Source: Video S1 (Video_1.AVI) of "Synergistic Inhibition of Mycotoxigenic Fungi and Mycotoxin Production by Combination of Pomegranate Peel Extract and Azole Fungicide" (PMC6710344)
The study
The authors test a pomegranate peel extract (PPE) and the azole fungicide prochloraz (PRZ), alone and together, on growth and toxin production of mycotoxin-producing fungi.

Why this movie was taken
To follow individual conidia (asexual spores) of Aspergillus flavus NRRL 3518 over time under each treatment. Four labelled panels: untreated control (top left), PPE 1250 µg/ml (top right), PRZ 0.125 µg/ml (bottom left), and both at those doses (bottom right). Each single dose is below the minimum inhibitory concentration of that compound. Conidia were in a 24-well plate at 28°C, filmed with a 10× objective. The methods state bright field illumination and describe no fluorescent marker; fungal material appears bright on a dark background. Images were taken every 30 min for 24 h; the green clock in each panel ends at about 24:00. The green scale bar seems to read 200 µm, but is hard to read.

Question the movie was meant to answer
How do conidial germination and hyphal growth compare among the four conditions over 24 h?

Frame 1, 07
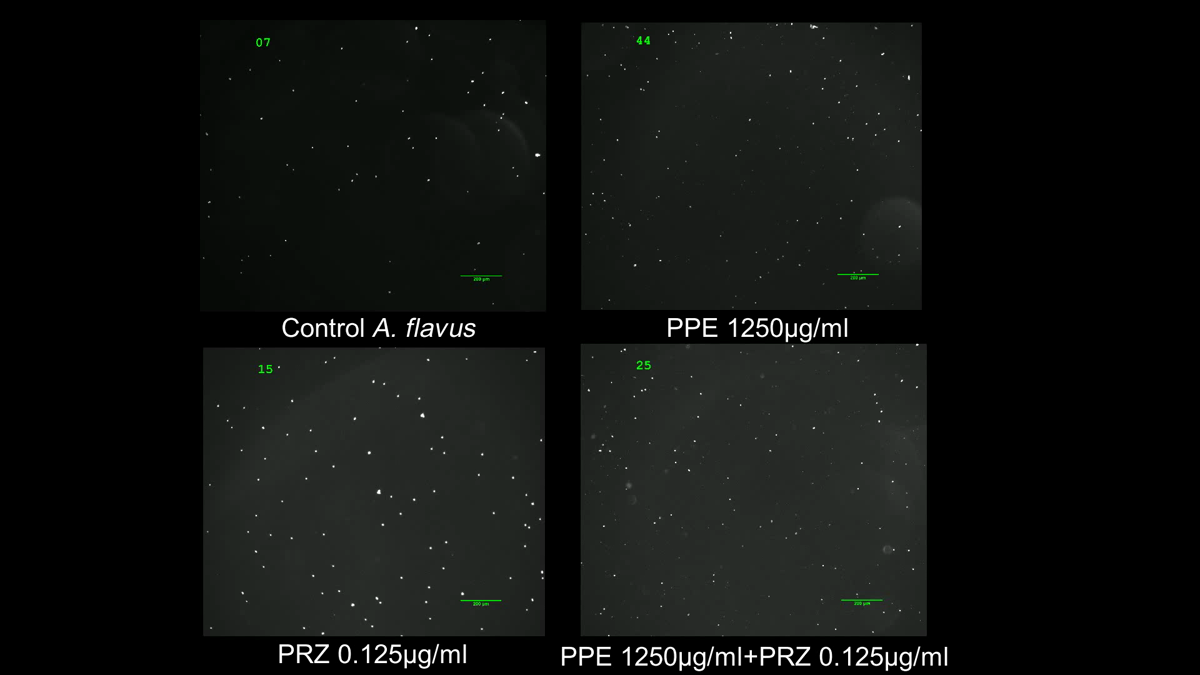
Asexual spores (conidia) of *Aspergillus flavus* have settled in four wells, and none has visibly germinated. In every panel they are compact, separate bright points without germ tubes; the few larger ones are probably small clumps. At this scale a conidium, normally a few micrometres wide, is barely resolved, so early swelling could go unseen.

From other work, a conidium stays dormant behind a hydrophobic, pigmented wall, living on stored trehalose and mannitol. Water and nutrients restart metabolism; the spore swells evenly, then fixes a polarity site and pushes out a germ tube. Secretory vesicles carried to the tip supply membrane and wall-building enzymes, so the hypha elongates, then branches into a mycelium.

The treatments may strike different steps. Prochloraz inhibits CYP51, starving new membrane of ergosterol; because spores carry some sterol, azoles often slow extension more than germ tube emergence. Pomegranate peel is rich in ellagitannins such as punicalagin, which may bind proteins or chelate metals, though its target here is unknown. Each dose alone is below its inhibitory concentration, so the test is whether together they block what neither blocks alone. The control field starts with fewer spores than the treated fields, so each spore's fate is a fairer comparison than total coverage.

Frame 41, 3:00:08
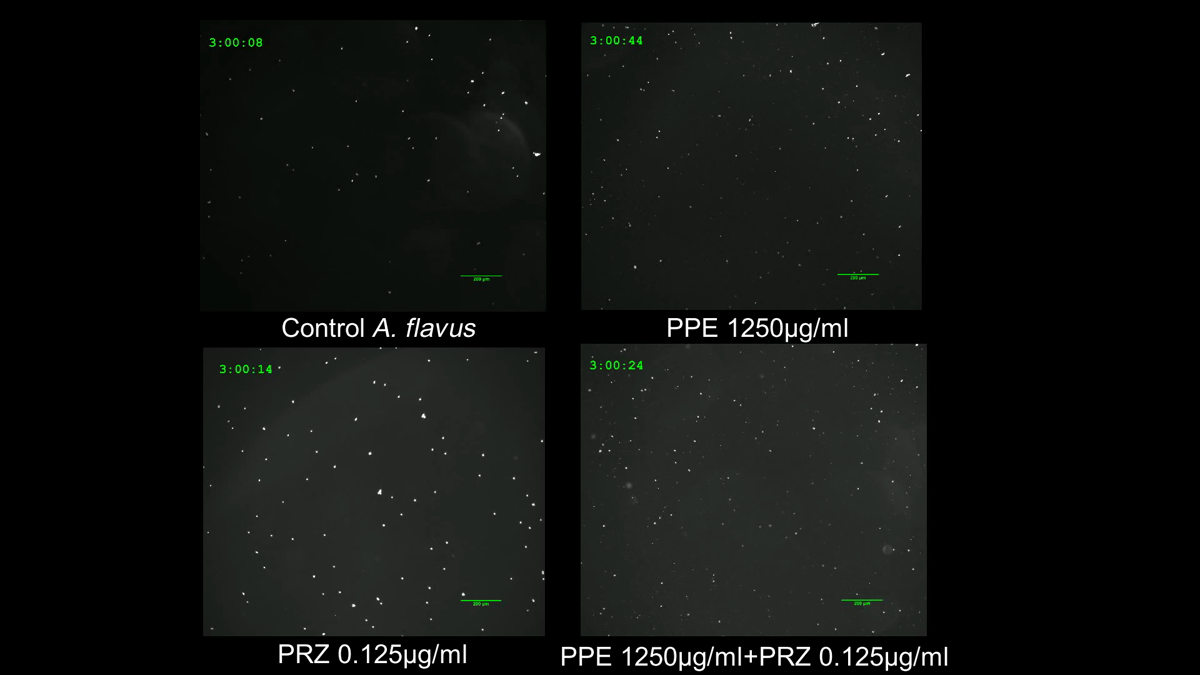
The conidia are still in the lag before germination: three hours on, no single spore in any of the four wells shows a clear germ tube, and most hold their positions, so they are settled on the well floor. Because the untreated spores are just as quiet, the stillness of the treated ones is not yet evidence of inhibition.

Outward rest need not mean dormancy. In *A. flavus* kept in liquid medium, these first hours are a phase of even swelling, with germ tubes forming only between 5 and 10 h (PMC9412981). Water uptake, trehalose breakdown and translation of stored mRNAs are probably under way at least in the control, but swelling of a micrometre or two would be lost at this magnification.

One exception is the large body near the control field's edge, probably a spore clump. It kept a length of about 30 µm until 2:00, then drew out a point on one side and reached about 39 µm by 3:00, if the bar reads 200 µm. One-sided, progressive lengthening fits an early germ tube from one of its spores better than a shift of the clump, though a rearrangement cannot be excluded yet. A clump could germinate first because it holds more spores and so more chances of an early one.

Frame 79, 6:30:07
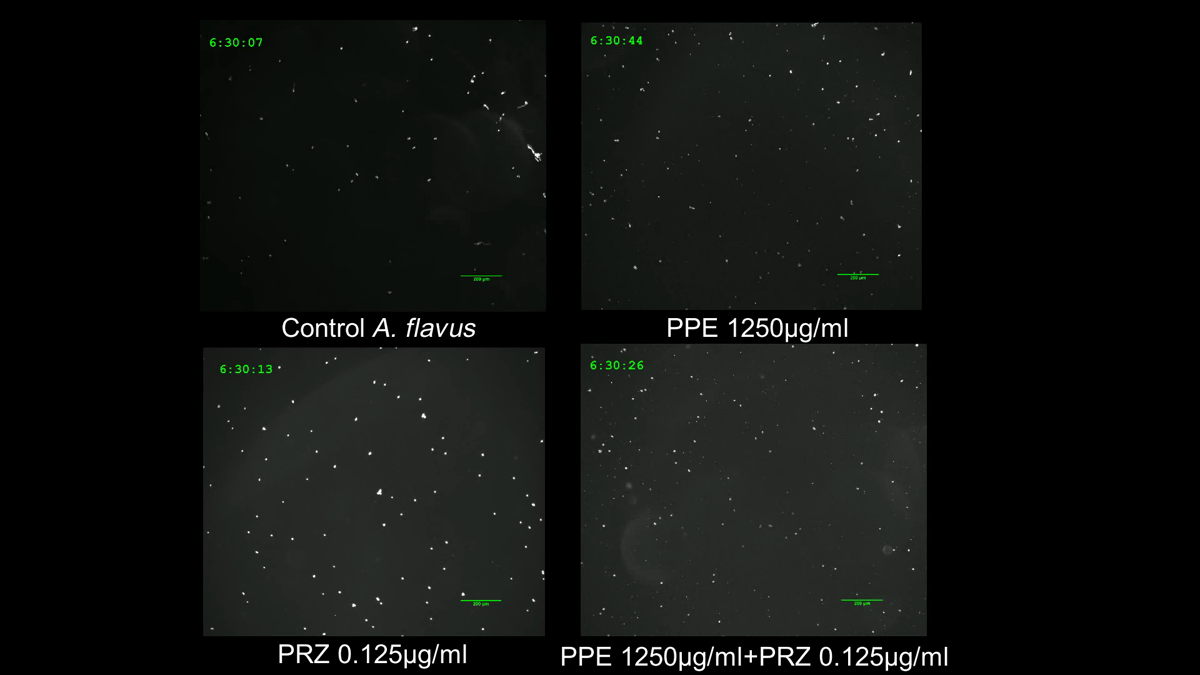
The untreated conidia have left the lag and switched to polarized growth. The edge clump has lengthened without a break from about 40 µm at 3:00 to roughly 100 µm now, faster after 4:30-5:00, so its pointed side was a germ tube. From 5:30 several nearby spores also carry germ tubes, some tens of micrometres long if the bar reads 200 µm. Many control spores are still compact, so germination is asynchronous, probably reflecting differences in reserves or in when each spore fixed its polarity site.

Under PPE, some conidia have become short rods by 6:00-6:30, which suggests they are starting to germinate, with less outgrowth than the leading control spores. PPE at this dose therefore does not seem to block polarization in every spore.

The PRZ-only and combined conidia show no clear germ tubes, although they scatter slightly more light than in the first hours, which fits early swelling. Stored sterol may not be enough for visible emergence here, or prochloraz may only be delaying it. The two wells look alike, so nothing yet indicates synergy.

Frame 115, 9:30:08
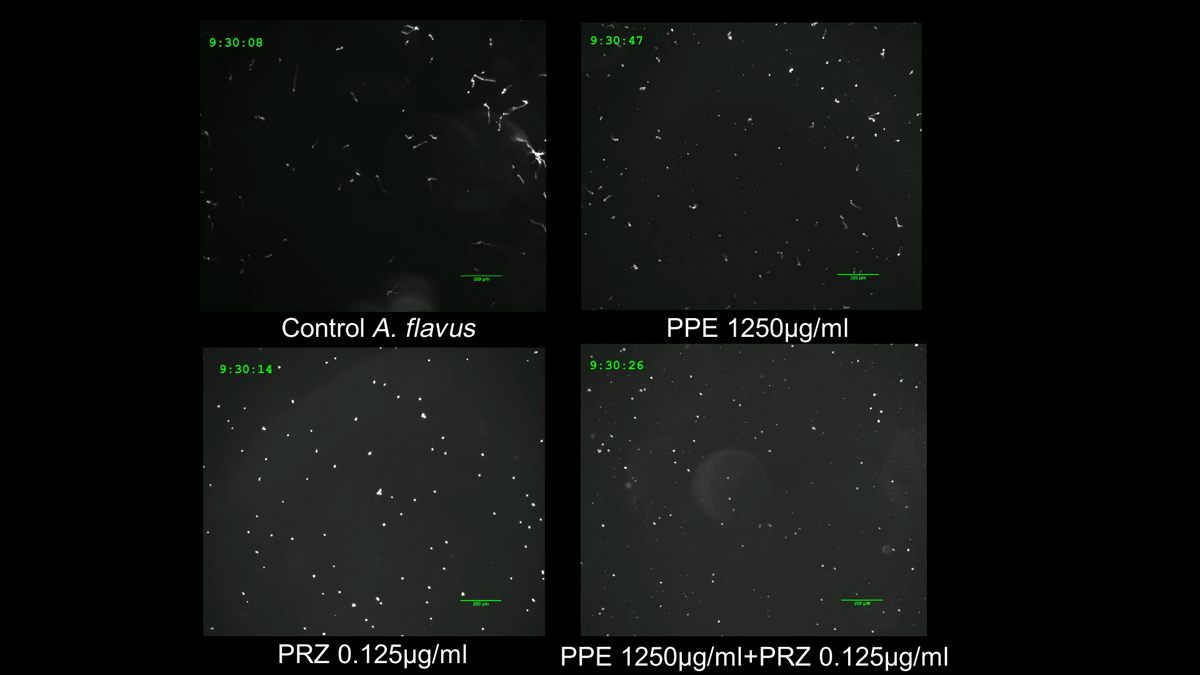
Germination has become general in the control. Most untreated conidia now carry a germ tube, many emerging or clearly lengthening after about 7:30-8:00. The leaders reach roughly 100-140 µm if the bar reads 200 µm, so vesicle delivery is probably sustaining tip growth. Several bodies bear two processes, through a second germ tube, branching or adjoining spores. The edge clump now radiates hyphae in several directions.

Under PPE, the short rods have lengthened into short, often bent tubes, confirming germination, but they are generally shorter than the control's and many spores stay compact. PPE could be delaying emergence, slowing extension, or both.

Single PRZ and combined conidia still show no clear tubes; only one clump under PRZ has drawn out a short point. Yet these spores are not inert: since the first hours they have become about 1.4 and 1.6 times as bright and slightly broader, while static debris in the combined well has not. That fits swelling, so both treatments probably let spores leave dormancy but hold them before, or very early in, polarized growth. Ergosterol shortage may be hindering tip assembly. Because PRZ alone already holds the spores, any added effect of PPE cannot yet appear; later escape from PRZ alone would expose it.

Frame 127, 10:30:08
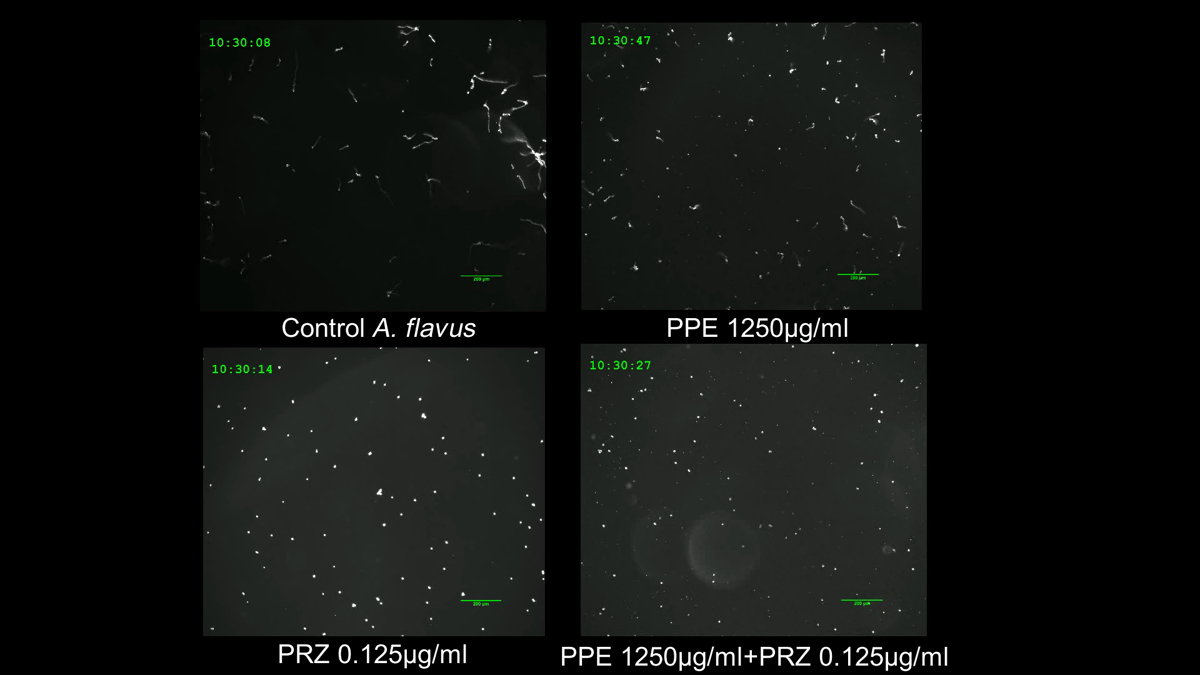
Untreated hyphae are now in sustained tip growth, and the main change is extension of existing tubes rather than a new wave of germination. One leading tube near the edge clump gains about 60 µm in this hour and several neighbours roughly 30-40 µm, if the bar reads 200 µm. That is about 0.5-1 µm per minute, which probably requires continuous vesicle delivery and turgor. The clump's radiating hyphae also lengthen; the brief glow over it at 10:00 was gone by 10:30, so it was optical, not a burst of biomass. A few control spores remain compact, so some still lag.

PPE-exposed germlings also extend: the fastest gain about 25-45 µm in the hour, while a typical tube gains about 10 µm, roughly half the control's. The leading PPE tubes thus grow at more than half the speed of the leading control tubes. PPE may slow extension as well as delay emergence, but younger tubes are often slower anyway, and tips that leave the focal plane look shorter than they are.

PRZ and combined spores remain without tubes, apart from the one pointed clump under PRZ, and the two treatments remain indistinguishable.

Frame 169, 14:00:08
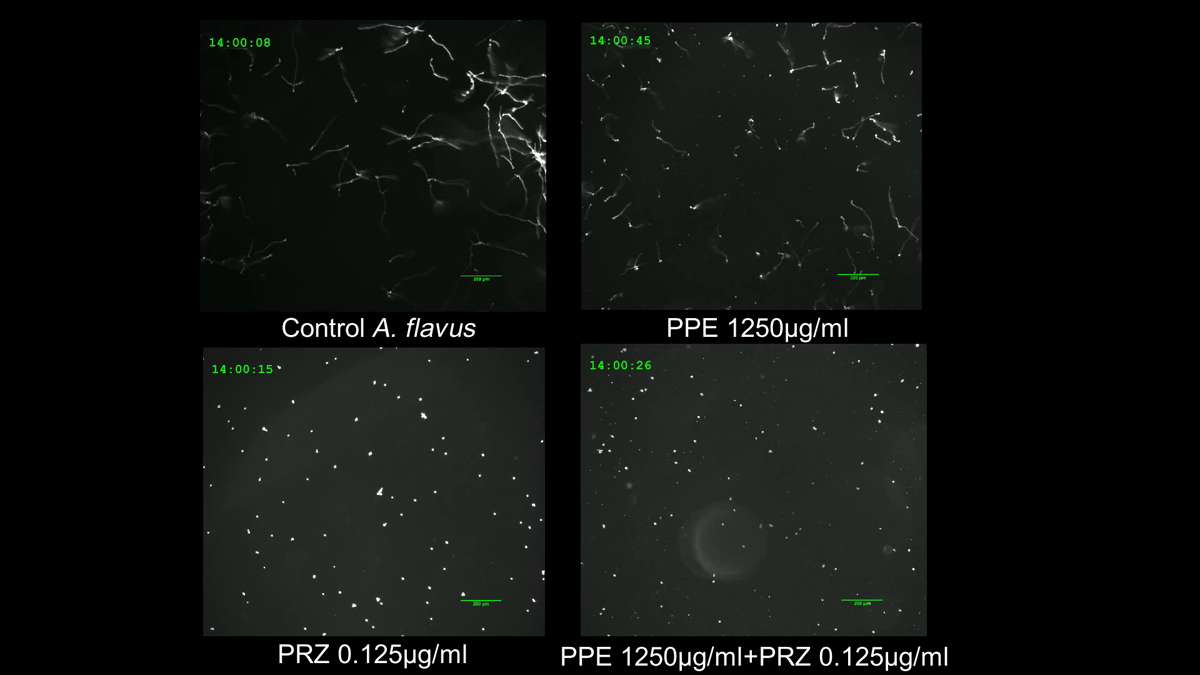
Untreated germlings are becoming a young mycelium. Tips keep extending, some gaining about 100-170 µm since 10:30 if the bar reads 200 µm, and many bodies now carry several processes. New sites of polarity, whether extra germ tubes or branches, probably multiply the growing tips, so biomass rises faster than any single hypha lengthens. Around the edge clump the hyphae overlap into a mesh, and some blur as they probably grow up off the well floor.

PPE-exposed germlings have also lengthened clearly, and the longest now reach roughly 200-300 µm. One leader has grown at about 40-55 µm per hour since 10:00, close to many control tips, so for the leading tubes a delayed start explains more of the gap than slow extension does. The response is uneven: typical PPE tubes still gain less than control tubes, and other spores remain short or compact.

Under PRZ alone the first outgrowths are appearing. One conidium became a rod at 13:00, and by 14:00 a few others and two or three clumps carry short points, about one spore in fifteen. Polarity can therefore be established late despite prochloraz, perhaps on residual sterol. Combined-treatment spores have swollen further but show no clear tubes.

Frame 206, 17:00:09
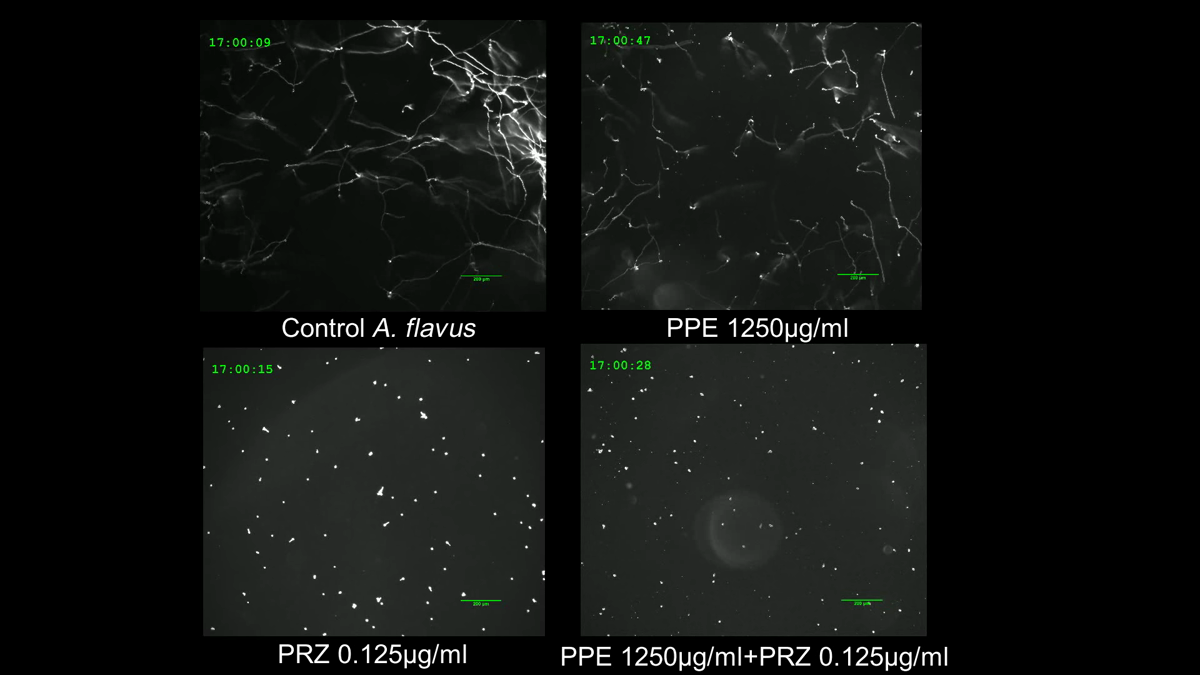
Untreated hyphae are knitting into an interwoven mycelium. Tips keep extending and new processes arise, so formerly separate colonies now overlap; fusion cannot be told from crossing here. One late control spore, which put out its tube only around 13:00, now carries a curved, blurring hypha, so germination was spread over many hours. Related aspergilli show the same spread within one spore population (PMC9363317). Each new tip probably draws on secretory supply from the hypha behind it.

PPE-exposed germlings also keep lengthening, and several now span gaps between neighbours. The leading tubes advance about 50-70 µm per hour, as fast as control tips, but their mesh remains sparser and short germlings persist. This still fits delayed, uneven germination better than a lasting block on extension.

Under PRZ alone, late germination is spreading: about one conidium in seven is now more than 10 µm longer than at the start, and the longest rods and clump outgrowths measure about 30-50 µm. Prochloraz therefore imposes a long delay rather than a stop in these spores, perhaps because residual CYP51 activity slowly supplies ergosterol. Under the combination a similar share has changed, but only into oval or pointed bodies, most gaining about 10-15 µm. Any difference between the two wells is so far in the length of outgrowth, not in how many spores respond.

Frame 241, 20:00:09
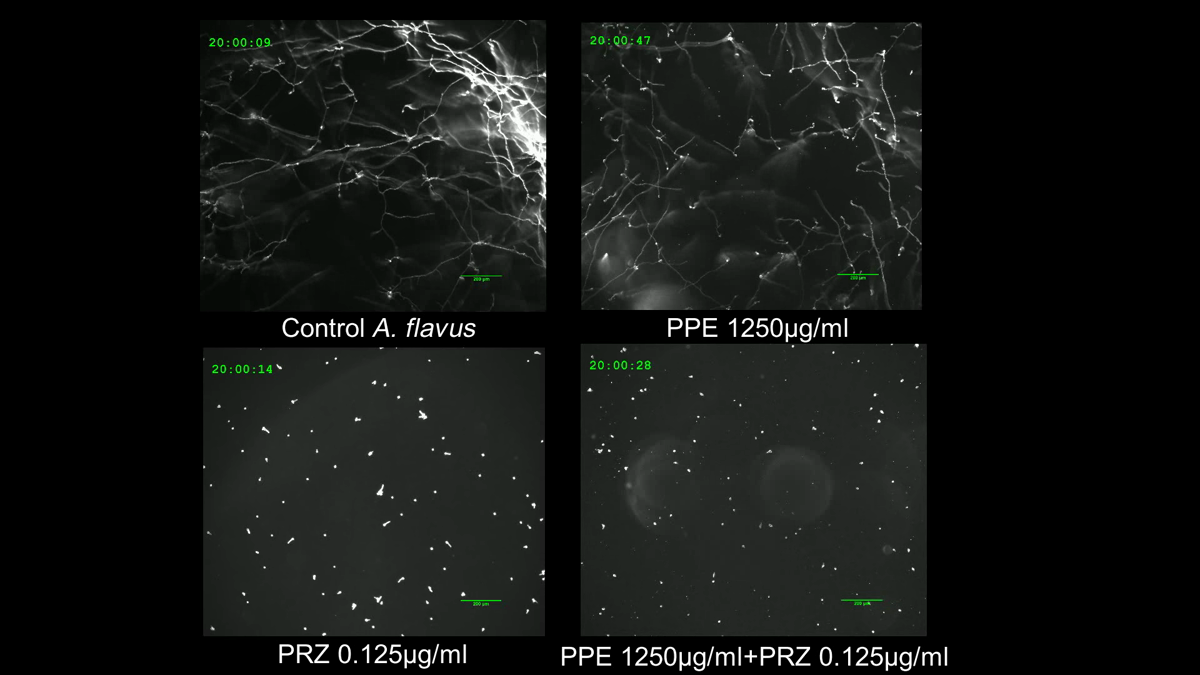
The untreated mycelium is starting to make a new kind of side process. Besides extending by about 150 µm in three hours, some hyphae have put out short, thick branches near the old germling bodies, and one or two of these now end in a bright, rounded tip. Ordinary vegetative tips stay narrow, so these ends have probably switched from polar growth to swelling, perhaps as early spore-bearing stalks (conidiophores). The mesh around the edge clump thickens as well.

PPE-exposed hyphae keep extending and crossing into a fuller network, further evidence against a lasting block on elongation; no such rounded ends are evident there.

Under PRZ alone, about a third of the conidia are now more than 10 µm longer than at the start; ten lengthened by 8-15 µm since 17:00, if the bar reads 200 µm. Polarity is established in these spores, but scarce ergosterol may limit the membrane supply for fast tip growth, since control tips advance about ten times faster.

Under the combination most conidia remain compact, but about a quarter have become oval, pointed or shortly elongated. The contrast with PRZ alone is mainly that outgrowths stay shorter, which suggests PPE strengthens the inhibition; one field cannot separate synergy from additive effects.

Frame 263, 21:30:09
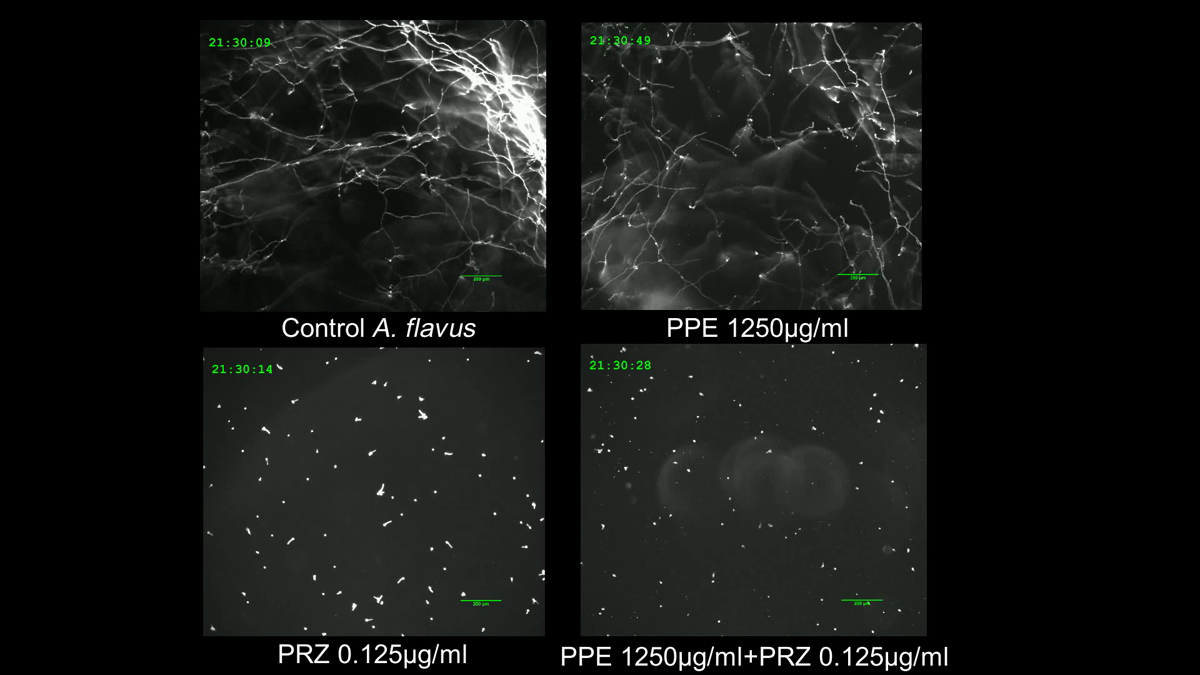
The untreated mycelium is both extending and differentiating. Tips at the margin of the dense mesh gain roughly 60-100 µm in these 90 minutes if the bar reads 200 µm, so nutrients do not yet seem limiting. Short side processes multiply along older hyphae and around the old germling bodies, and several now end in bright, rounded tips where there was only a thin point, or nothing, an hour or two earlier. These look like stalks swelling at the end, as an early conidiophore would, although swollen vegetative tips remain possible. Around the edge clump, overlapping hyphae merge into a brighter mass, with haze probably from hyphae above the focal plane.

PPE-exposed hyphae also keep extending and crossing, and their network and haze thicken, so this dose alone still permits mycelium formation.

Under PRZ alone, outgrowth is slow but widespread: over a third of the conidia lengthen by a few micrometres or more in these 90 minutes, some by 10-15 µm. All remain far shorter than hyphae without PRZ, consistent with limited membrane supply at the tip.

Combined-treatment bodies show no net lengthening over the same time and keep their places; the shifting rings there are optical. Viability remains unknown.

